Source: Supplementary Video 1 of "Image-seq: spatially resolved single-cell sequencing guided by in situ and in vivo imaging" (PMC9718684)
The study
The authors build a microscope with an imaging path and a laser ablation path, so that chosen cells can be sampled from mouse bone marrow with a micropipette under image guidance and then sequenced. They apply it to normal marrow and to mouse models of acute myeloid leukemia.

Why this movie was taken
It documents the in vivo sampling procedure in the skull (calvarium) marrow of an anaesthetised mouse carrying leukemia cells. Red is confocal reflectance, used to see the micropipette, bone, marrow and vasculature; it is not a cell-specific label. Cyan is the two-photon signal of the target leukemia cell (the AML cells express GFP; which AML model is not stated for this video). A round opening in the bone was made by laser ablation before recording. Single panel; printed labels and outlines mark bone, the opening, the micropipette (MP) and other structures; the marrow cavity is outlined in white where shown. Scale bar 50 µm. No clock is printed; playback speed and any changes in focal depth are not stated.

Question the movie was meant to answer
Can a micropipette be used under image guidance to sample a chosen cell in the marrow of a living mouse, and what happens to the pipette, the cell and the surrounding tissue?

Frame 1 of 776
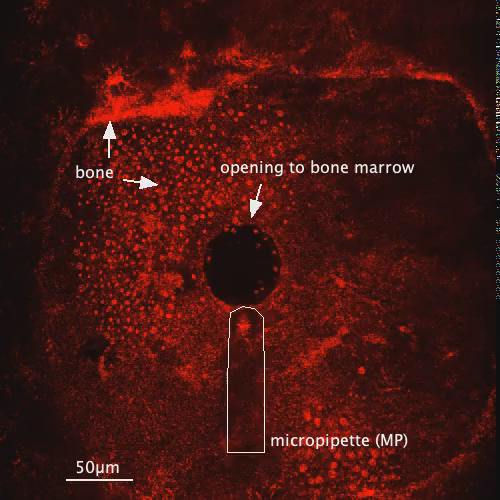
The calvarium is a thin plate of mineralised bone enclosing marrow cavities, where haematopoietic cells sit packed among stromal cells and thin-walled sinusoids that carry slow blood flow and let mature cells enter the circulation. In AML, leukemic cells occupy these same niches, and other work shows that they can remodel the vessels and displace normal haematopoiesis (PMC5766835). Cell state depends partly on this local position, which is lost when marrow is flushed out, so the experiment tests whether one chosen GFP-expressing cell can be drawn from its niche in a living animal.

At the start, the marrow is accessible but has not visibly been entered. The bone scatters light strongly along the labelled edge. Small round spots, about 3–4 µm wide and 5 µm apart, cover much of its surface and a few lie inside the opening, where there is no bone, so they are probably loose blood cells or particles at the outer surface; reflectance cannot identify them. Laser ablation has removed a disc of bone about 57 µm across, wide enough for the roughly 27 µm outlined pipette. The opening returns almost no other signal, probably because the focal plane lies near the outer surface, above the marrow. The pipette tip waits at the rim, and no leukemia-cell signal is visible, so neither the target nor blood flow can be assessed yet.

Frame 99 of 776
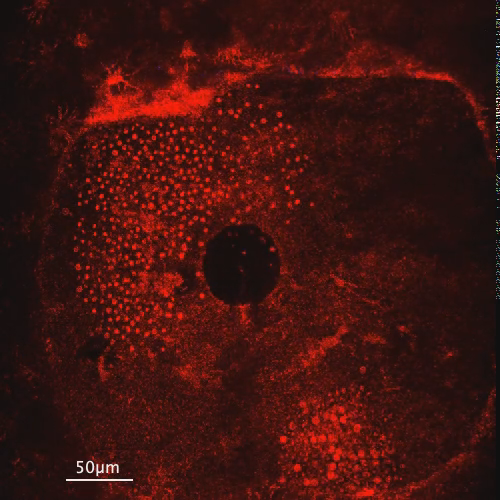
The marrow still appears untouched, but the pipette has now crossed the rim of the bone opening and its tip is reaching into it. A faint reflective streak enters from the rim early in the interval, and small glints lie near the centre later on, while a dark band over the adjoining bone is probably the shaft's shadow. The opening keeps its size and position, as expected of rigid mineralised bone, so the pipette is passing through without visibly displacing the skull.

The round spots sharpen from rings toward solid points. Those over the bone largely hold their places, whereas those inside the opening change position, which supports loose objects over mineral scatter. At about 3–5 µm, they could be blood cells, perhaps red cells, or particles in fluid on the bone, but reflectance cannot decide. Their sharpening may reflect a small focus shift or settling. No GFP-positive leukemia cell is visible yet, so nothing shows contact with the target.

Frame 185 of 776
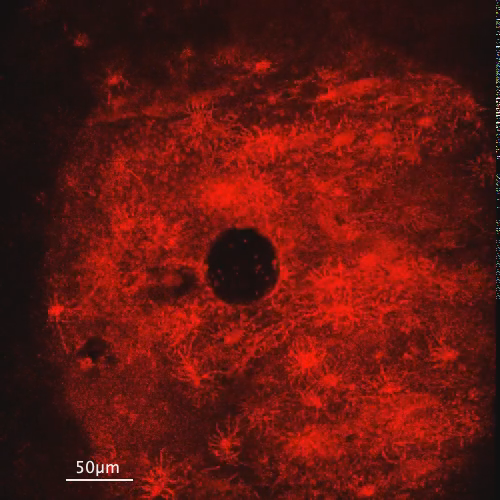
The bone around the opening now shows its resident osteocytes, star-shaped cells with fine branching processes. In the last step the dotted layer gives way to this network, too abruptly and widely for cells to have rearranged; the focal plane has almost certainly moved into mineralised matrix. The contrast probably comes from the refractive mismatch between mineral and the fluid-filled lacunae and canaliculi, an interface that other work shows can outline this network in mouse calvaria by third-harmonic imaging (PMC5655444), and through which osteocytes are known to exchange signals and nutrients. The spots vanish at this depth, supporting loose cells or particles outside the matrix.

Before this shift, the pipette's reflective streak crosses the opening, then disappears while the surrounding bone stays unchanged. The pipette itself therefore left that plane, either descending or withdrawing; the "insertion of MP" label favours neither conclusively. Osteocyte outlines remain recognisable close to the opening, with no obvious fracturing, though this says nothing about cell viability. No GFP-positive target or marrow entry is visible yet.

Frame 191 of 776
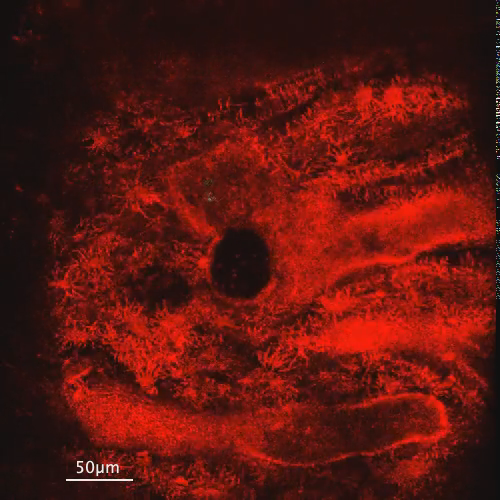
The mineralised plate is giving way to marrow cavities, as the focal plane very probably descends through the bone. The spaces do not form during this interval: diffuse reflective patches broaden, then resolve into smooth-walled compartments with bright rims, consistent with the focus crossing each cavity's roof and then its endosteal surface. Their branching, elongated shapes suit channels that house marrow and sinusoids, although reflectance alone cannot separate vessel from marrow. Osteocytes fill the bone between them, and many fine processes form fringes along the cavity walls; in bone generally, canaliculi toward these surfaces link osteocytes to endosteal cells and vascular fluid.

The ablated shaft narrows from about 57 to 50 µm across, probably a taper at this depth rather than bone movement. Beside it, one cavity now contains faint, pale specks, the first two-photon signal in the marrow. They could be a GFP-expressing cell or autofluorescence, but are too weak to outline a cell. The pipette is not visible here.

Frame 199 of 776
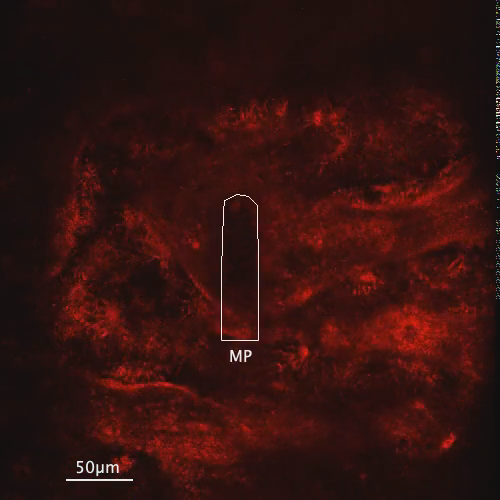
The chosen leukemia cell now comes into view inside the marrow, marked by the authors as "target cell", with the pipette outlined beside it. As the focus probably continues down, the bone walls spread apart until the ablated shaft opens into one broad, grainy cavity, so the target sits in soft marrow below the endosteal surface. Its two-photon signal, compact and perhaps 7–8 µm across, brightens and then fades while the bone dims too, as expected of a small cell crossed by a moving focal plane. The faint specks in my last note lie about 25 µm from this cell and are still present beside it, so they are a separate source, another cell or autofluorescence.

The round dark shaft stretches toward the target and becomes pipette-shaped, probably because deeper planes cut the slanted glass or its shadow. The outlined tip ends almost where the cell was seen, showing lateral alignment but not contact. The missing GFP signal does not show aspiration; focus or shadowing could hide it.

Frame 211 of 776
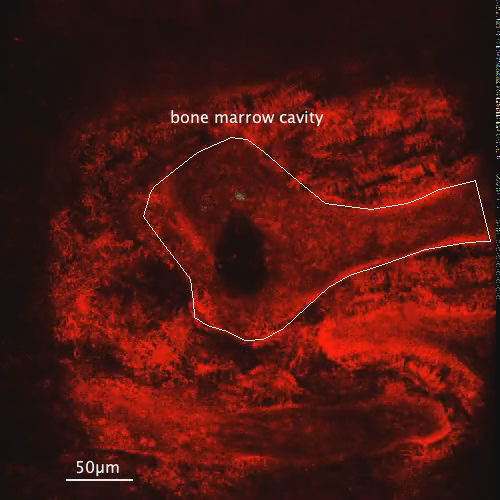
The leukemia cell is still in its niche, so its disappearance in the last note was loss of focus, not aspiration. The bone patterns first pass a little beyond the previous plane, then return in reverse order: the cavity walls sharpen, reflectance recovers, and the compact two-photon signal reappears close to its earlier position. Such an ordered return fits the focal plane rising again; living bone cannot reshape and restore itself this way.

The outlined cavity shows a bulb of grainy marrow continuing into a narrower channel, with fine fringes, probably canaliculi, in the bone beside it. In the neighbouring compartment, the ringed patch of radiating lines at the turning point broadens into a bright, marrow-like space as focus returns, so it was probably that cavity's floor cut tangentially.

The target lies roughly 10–15 µm beyond the dark pipette-shaped region. That region may be shadow rather than the glass itself, so contact remains unproven. The marrow shows no obvious displacement.

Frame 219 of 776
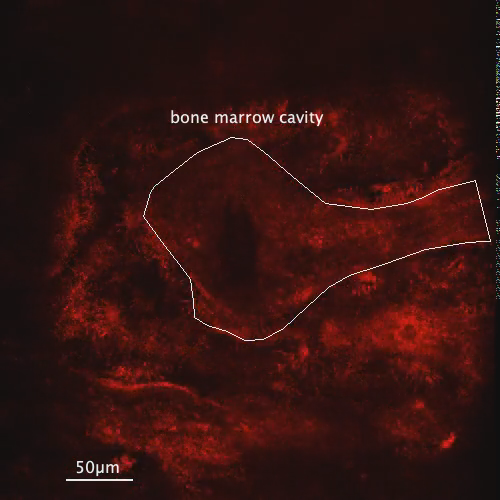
The leukemia cell is holding its place in the marrow, not drifting with the blood. As the focus very probably descends again, the cell's GFP signal strengthens, fades and is lost at nearly the same site as in earlier passes. A freely circulating cell would have been carried away, so this one is probably lodged among marrow cells or held against a vessel wall. Bone and marrow reflectance fall with it, so the loss again fits depth, not aspiration.

The neighbouring cavity's bright interior gives way to darker contents between reflective rims, then to a diffuse patch with a ring about 10–12 µm across. This repeat supports my reading of that patch as the cavity floor; the ring may be a small vascular canal or an osteocyte lacuna. In the target's channel, a grainy strip briefly separates from darker lanes, perhaps sinusoids, though no flow is resolved.

The pipette-shaped darkness softens and narrows with depth, favouring shadow over glass. Contact is still not shown.

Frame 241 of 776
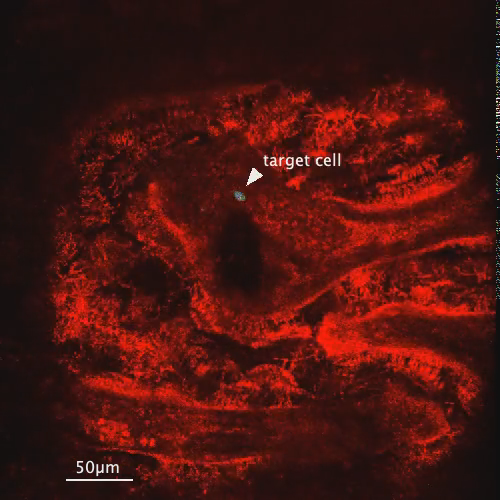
The leukemia cell remains in its niche, where the authors again label this compact GFP signal, about 8 by 6 µm, as the chosen target. It returns at its earlier site after another deep excursion, so it is still lodged in the marrow and has not been aspirated.

The focus probably first sinks further: the cavity walls dissolve, leaving a grainy strip of marrow in the channel and scattered star-shaped osteocytes in the bone around it. These are probably the channel's lowest reaches and the bone beneath. The sequence then reverses, restoring the fringed walls and finally the cell. The ring in the neighbouring cavity's floor stays faintly visible through several planes, which slightly favours a small canal over a single lacuna.

The pipette-shaped darkness splits into two faint prongs at the deepest planes and re-forms as a single wedge, supporting a shadow whose outline depends on depth. Its tip ends within about 10 µm of the target, so the approach is well aligned, but contact and suction are not shown.

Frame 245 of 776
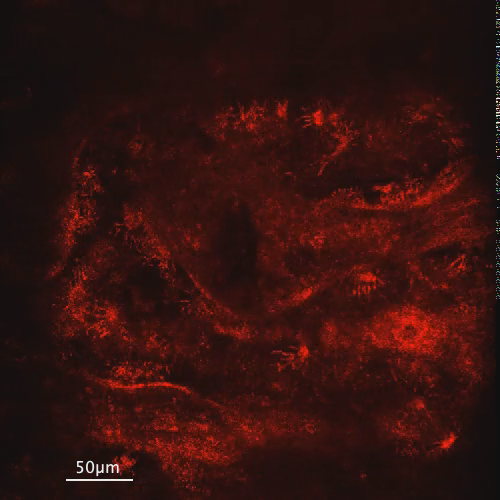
The leukemia cell sits within the marrow rather than on the cavity floor. As the focus probably descends once more, its GFP signal fades to a faint trace at the same site and then disappears, while grainy marrow and a bone wall still outline the cavity below. The cell also lies about 40 µm from the nearest clear side wall, so it is unlikely to be held directly on those bone surfaces. Neighbouring marrow cells or a vessel may hold it, but neither is resolved here.

The adjacent cavity has already closed to its ringed floor patch at this depth, so it is shallower than the target's cavity. In the bone between them, an osteocyte sends a comb of parallel processes toward that neighbouring space, consistent with canaliculi directed at a marrow or vascular surface.

The pipette-shaped darkness again only narrows and softens, and the marrow beside it is not visibly displaced. This is another depth pass, with no evidence of aspiration.

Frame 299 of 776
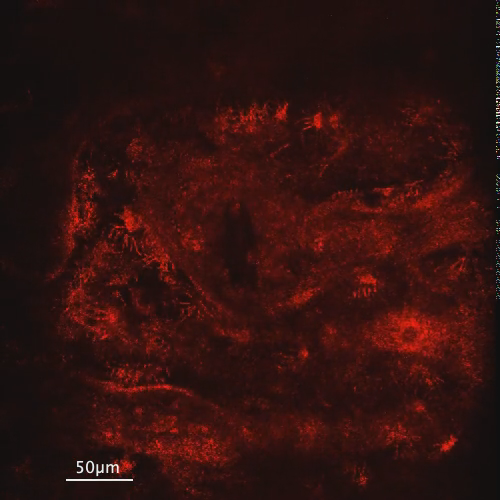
The leukemia cell's fate remains open: no clear GFP signal returns at its site, but the focal plane was already below it, so this is not evidence of capture. The marrow and bone first hold almost steady, ending the large depth excursions. Midway through, the osteocyte between the cavities loses most of its comb of processes, while another beside the target's cavity gains a radiating fringe. Fixed canaliculi in mineral cannot rearrange like this; the new bone pattern resembles the next deeper level of the earlier pass, so the plane has probably sunk by a few micrometres, or the skull has moved slightly in depth.

At the same time the pipette-shaped darkness changes from one smooth wedge to a forked shape, with two dark bands and a small reflective spot between their tips. The bands may be shadows of the glass walls on either side of the lumen. A similar fork appeared at depth in the previous deep pass, so the depth shift explains it well and pipette descent is not shown. The surrounding marrow keeps its texture, with no clear displacement or bleeding, and aspiration is not shown.

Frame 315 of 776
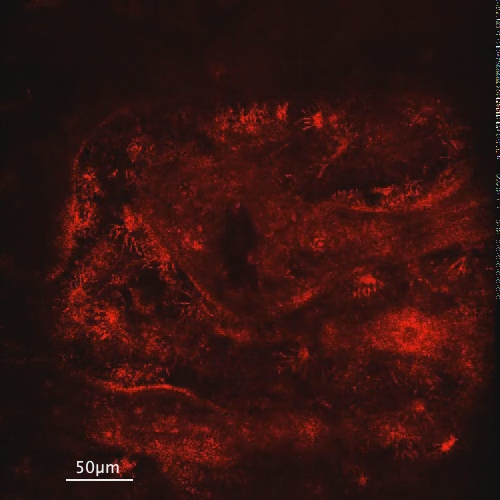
The leukemia cell very probably still lies at its original site. As the focal plane very probably rises and then sinks back, a faint pale trace appears just beyond the pipette-shaped darkness at the shallowest point, where the target was seen before once a shift of about 1.5 µm shared by the whole skull is allowed for. It is too weak to outline a cell, but stands out from the surrounding marrow and argues against capture.

The bone supports a depth pass. The neighbouring cavity opens from its ringed floor into a marrow channel with bright walls, then closes around the same ring, while the osteocyte between the cavities loses and regains its comb of processes. Within the target's channel, smooth dark lanes appear beside grainy marrow. They may be sinusoids, but no flow is resolved.

The forked darkness becomes a smooth wedge at the shallower plane and is less clearly forked on return, further support for a shape set by depth. The small reflective spot at its tip persists at depth. The surrounding marrow returns without clear displacement, and neither contact nor aspiration is shown.

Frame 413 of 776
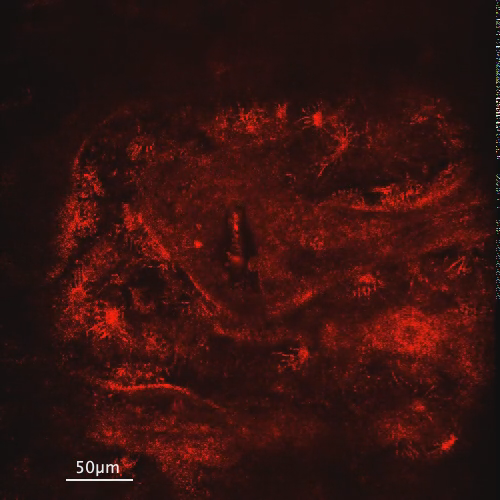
The pipette now appears to be entering the marrow plane itself. A reflective point inside its dark wedge lengthens toward the tip, then the whole streak shifts more than 10 µm back along the shaft, reaches about 40 µm in length and holds nearly steady. The cavity walls and osteocytes stay in place apart from small changes in sharpness that suggest a slight depth drift. Because the bone changes so little, moving glass, or material in its lumen, explains the streak better than refocusing. Slanted glass sinking through the plane would move its crossing back along the shaft, though a slight withdrawal would too. The marrow alongside shows no large displacement, so it probably yields locally around the glass.

The authors mark blood flow along a curved wall in a neighbouring channel. Reflective texture in a strip beside this wall changes between frames far more than marrow elsewhere, consistent with passing blood cells, though none can be followed. Perfusion there would mean the tissue remains supplied during entry.

A compact reflective spot sharpens about 30 µm from the pipette, possibly a granular cell. Only a barely detectable GFP trace appears just ahead of the pipette as the streak shifts, so neither contact nor aspiration is shown.

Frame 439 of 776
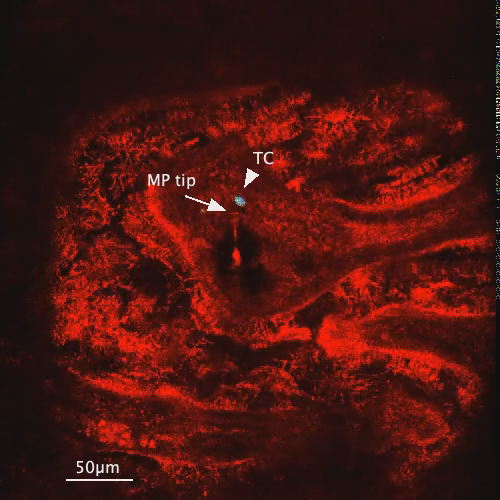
The leukemia cell is still in the marrow, now just ahead of the pipette, so its long absence was a matter of depth and not capture. Marrow and bone stay nearly unchanged for most of the interval. Then the neighbouring cavity opens from its ringed floor into a bright-walled channel and the target's GFP returns, as expected if the focal plane has risen to the cell's level.

The authors' label places the pipette tip about 10 µm from the cell's centre, leaving only a few micrometres between tip and cell edge. The reflective streak is still present at this shallower plane and runs to that tip, beyond the dark wedge. This supports glass or lumen as its source and the wedge as shadow, so the tip probably now lies in the cell's own layer.

The cell stays compact, about 8 µm across, but relative to the bone it now sits about 3 µm nearer the pipette side than in its earlier clear views. The entering glass has probably deformed the soft marrow and carried the cell with it; early suction or the cell's own movement is also possible. The marrow between them shows no clear tear or bleeding, and neither contact nor aspiration is shown.

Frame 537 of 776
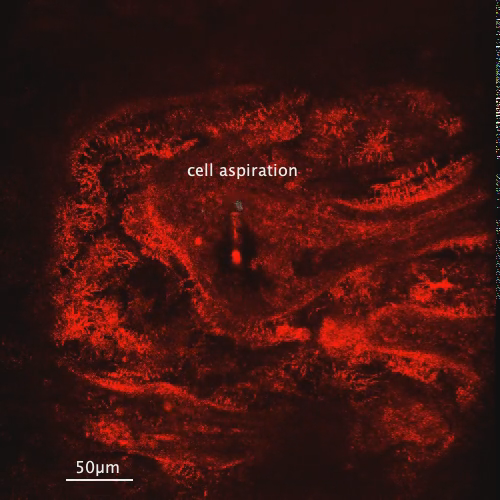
The leukemia cell is yielding to suction, creeping toward the pipette before its signal collapses. Early on the focal plane rises and returns, dimming the cell and brightening a second GFP-channel speck about 27 µm away, then briefly sinks below the cell. Once the plane settles, the cell holds its site beside a steady tip. Within a few frames of the authors' "cell aspiration" label it begins a slow approach, covering about 2.5 µm over some 16 frames while its GFP stays strong. In the last frame it lies about 4 µm from its resting site, smaller and much dimmer. The cavity walls stay put, so tissue or stage drift cannot explain this.

Fluid drawn into the lumen is probably dragging the cell. Marrow within about 30 µm also moves toward the tip, but by only about 0.4 µm, so the cell is slipping past neighbours that are packed, adherent or held by matrix. The dimming may mean that the cell is deforming or leaving the focal plane; it does not show lysis. The signal still lies just outside the tip, so capture is incomplete. The reflective streak ends in a stable flared tip facing the cell, strengthening its identity as glass or lumen. The surrounding marrow shows no obvious collapse, so the pull appears local.

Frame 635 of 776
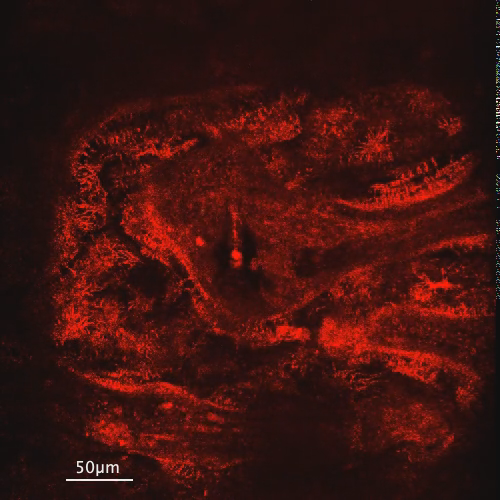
The leukemia cell has very probably been drawn into the pipette. Its GFP signal, last seen just outside the tip, is gone by the next view and never returns, while the cavity walls, osteocyte fringes and nearby reflective spot stay almost unchanged. A second GFP-channel speck about 27 µm away also stays visible, so neither refocusing nor a loss of detection explains the disappearance. The slow approach and then abrupt loss fit a cell that resisted until its attachments or packed neighbours gave way.

No GFP is detectable inside the lumen, so displacement out of the plane or lysis with dye loss remains possible; the cell may have been carried up the slanted glass, above this plane.

The pipette stays in place. As the cell is lost, a thin oblique reflective strand joins its mouth, perhaps marrow material caught by suction, and marrow within about 30 µm continues to draw in by a few tenths of a micrometre before stopping. Grainy marrow occupies the cell's former site without a visible cavity or spreading bleed, so neighbouring cells or fluid probably closed the gap. In a channel away from the pipette, reflective profiles keep changing between stable walls, consistent with continued blood flow.

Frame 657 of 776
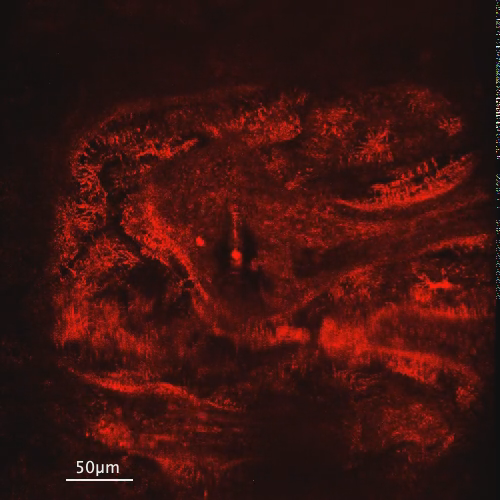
The marrow has settled around the parked pipette, and no GFP returns at the leukemia cell's former site. The tip, the reflective spot beside it and the cavity walls stay matched from view to view, so the cell has not slipped back into this plane. That modestly strengthens the case for capture, though the lumen still shows no GFP.

Blood is very probably still flowing in a vessel about 150 µm away. Two reflective bodies roughly 8 µm across disappear within a few frames, and others appear at different positions between unchanged walls. Cells carried past faster than the sampling would do this; they may be leukocytes or clustered red cells, and their direction cannot be followed.

At the end, a band of bone and marrow below the tip smears lengthwise while tissue above and below it stays sharp. A brief skull movement during scanning, perhaps a breath, explains this better than tearing or suction damage.

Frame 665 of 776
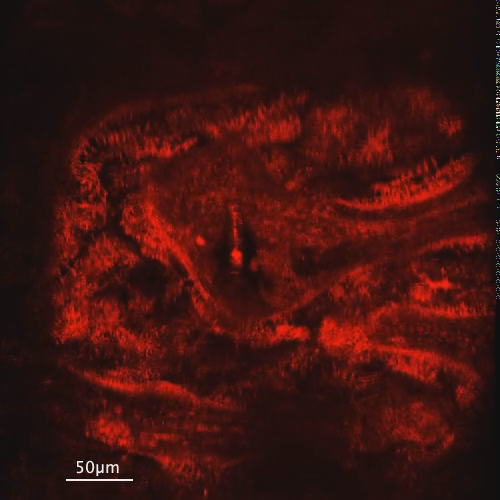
The living skull keeps shifting slightly around the pipette, most likely with breathing. Midway through, osteocytes, cavity walls and the reflective spot in the marrow near the pipette move together by about 4–5 µm, then return almost exactly. The shift is the same near and far from the tip, so the skull moves as a rigid block and the marrow travels with it. The lengthwise smearing now affects bone above the tip as well, and the underlying shapes return intact, supporting my earlier reading of motion over suction damage.

The pipette's reflections move only about half as far or less, probably because its holder does not follow the skull. Soft marrow therefore appears to absorb a few micrometres of relative motion without visible tearing or bleeding, though smearing could hide small injuries.

No GFP reappears at the tip or the leukemia cell's former site, which remains consistent with capture, but this interval adds no direct proof.

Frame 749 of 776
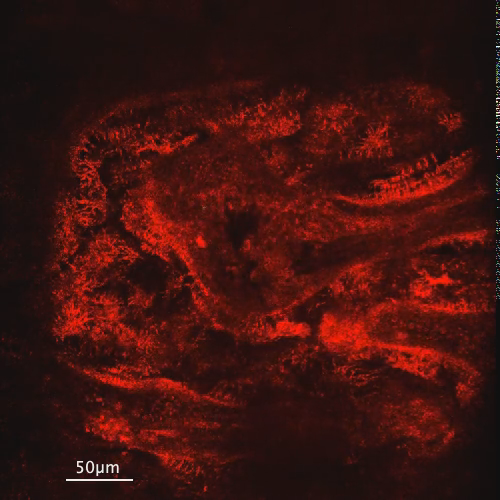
The marrow is being released as the pipette withdraws, and its structure remains largely intact. Early on the whole skull shifts about 3 µm past the pipette and stays there. The bright tip and its streak then hold steady until the "MP removal" label appears, break into small glints, and are gone by the next view. The cavity walls and osteocyte fringes do not move during withdrawal, so the glass has left this plane without the focus changing. The disappearance also confirms that the streak and tip came from the pipette or its contents.

The soft marrow does move: a reflective spot nearly 30 µm from the tip is carried about 3 µm in the direction of the retreating glass, and a rounded profile beside the shaft goes further. Marrow probably clings to the glass, or flows back as it leaves.

An irregular dark patch about 20–25 µm across remains where the tip and front of the pipette had been. It may be a fluid-filled track or a shadow from glass still above. No spreading bleed or broad collapse is visible, though reflectance could miss minor vessel injury.

No GFP is uncovered where the tip or leukemia cell had been. This weakens the idea that the cell stayed hidden beside the glass and strengthens the case for capture, without showing the cell inside the lumen.

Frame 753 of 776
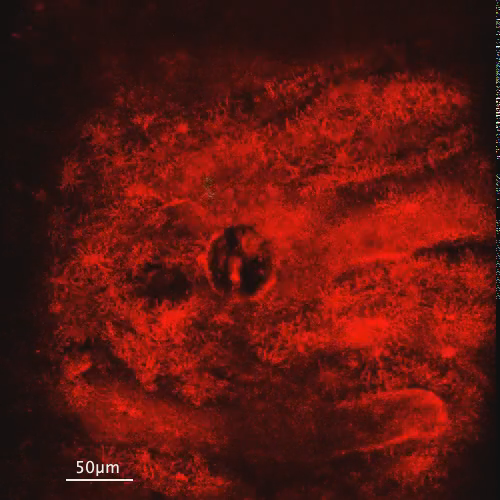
The bone around the sampling site remains intact as the focal plane very probably rises out of the marrow. The cavity walls first broaden, then the roofs close into reflective matrix within one step, and the ablated shaft returns as a smooth circle about 50 µm across. Branched osteocyte patterns lie close to its rim, with no visible cracking, although their viability cannot be judged.

The shaft is no longer empty. A reflective streak about 20 µm long and a rounder patch sit among dark fluid or shadow; they may be withdrawing glass, or marrow or blood drawn up behind it. They could also have shadowed the marrow below, so the dark patch I described may not be a true track.

No compact GFP-positive cell appears in these shallower planes, giving modest further support to capture. Faint pale specks in the marrow roof recall those seen near this depth before aspiration, so another cell or autofluorescence is likelier than the displaced target.

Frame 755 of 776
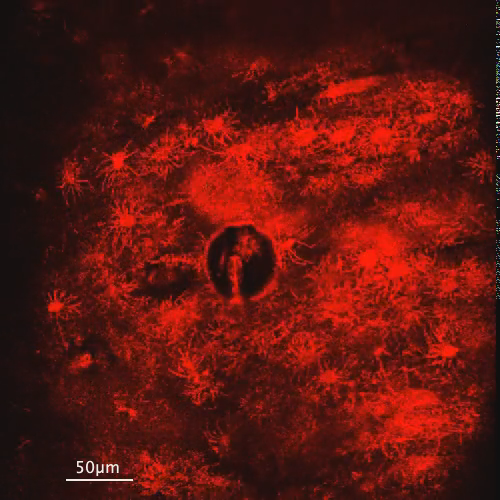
The osteocyte network around the sampling shaft is still in place, and the focal plane has very probably risen further into solid bone. The marrow roofs give way to many star-shaped osteocytes with radiating processes, across the whole field and too fast for cells to have rearranged. One osteocyte lies within about 10–15 µm of the shaft, and its clearest processes point away from the opening. Ablation may have removed those on the near side, although osteocytes can be naturally asymmetric; its shape shows preserved lacunar and canalicular structure, not survival.

Inside the shaft, the streak now measures about 35 µm and reaches the rim, with the rounder patch still beside it. This slightly favours slanted glass leaving over the rim, but marrow or blood clinging to the wall remains possible. Neither carries visible GFP, and the pale specks have vanished with depth, so the leukemia cell is not seen left behind in the shaft at this level.

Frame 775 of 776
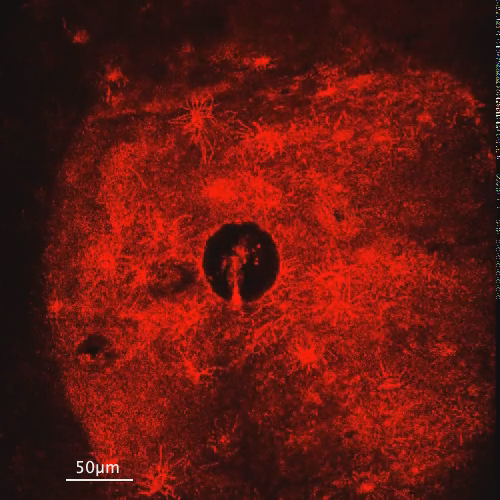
The calvarial bone around the sampling shaft keeps its structure as the focal plane very probably rises toward the outer surface. Within about six frames most osteocytes give way to finer, grainy matrix, leaving a few radiating cells, and the bone gains a curved edge, as expected where a flat plane cuts a domed skull. The shaft widens to about 57 µm, supporting its taper. Dark pits of roughly 5–20 µm in the matrix may be vascular canals or surface hollows. No cracking is visible, but cell survival and healing cannot be judged.

The view then holds nearly still. The streak and rounder patch stay in the shaft, the streak fixed at the same rim through several depths, which weakens my reading of slanted, withdrawing glass and makes residual marrow, blood or debris at least as likely.

No GFP-positive cell appears here. Together, the creep toward the tip, the loss without refocusing and the withdrawal that uncovered no GFP make capture likely; only the recovered cell or its sequence could prove it.

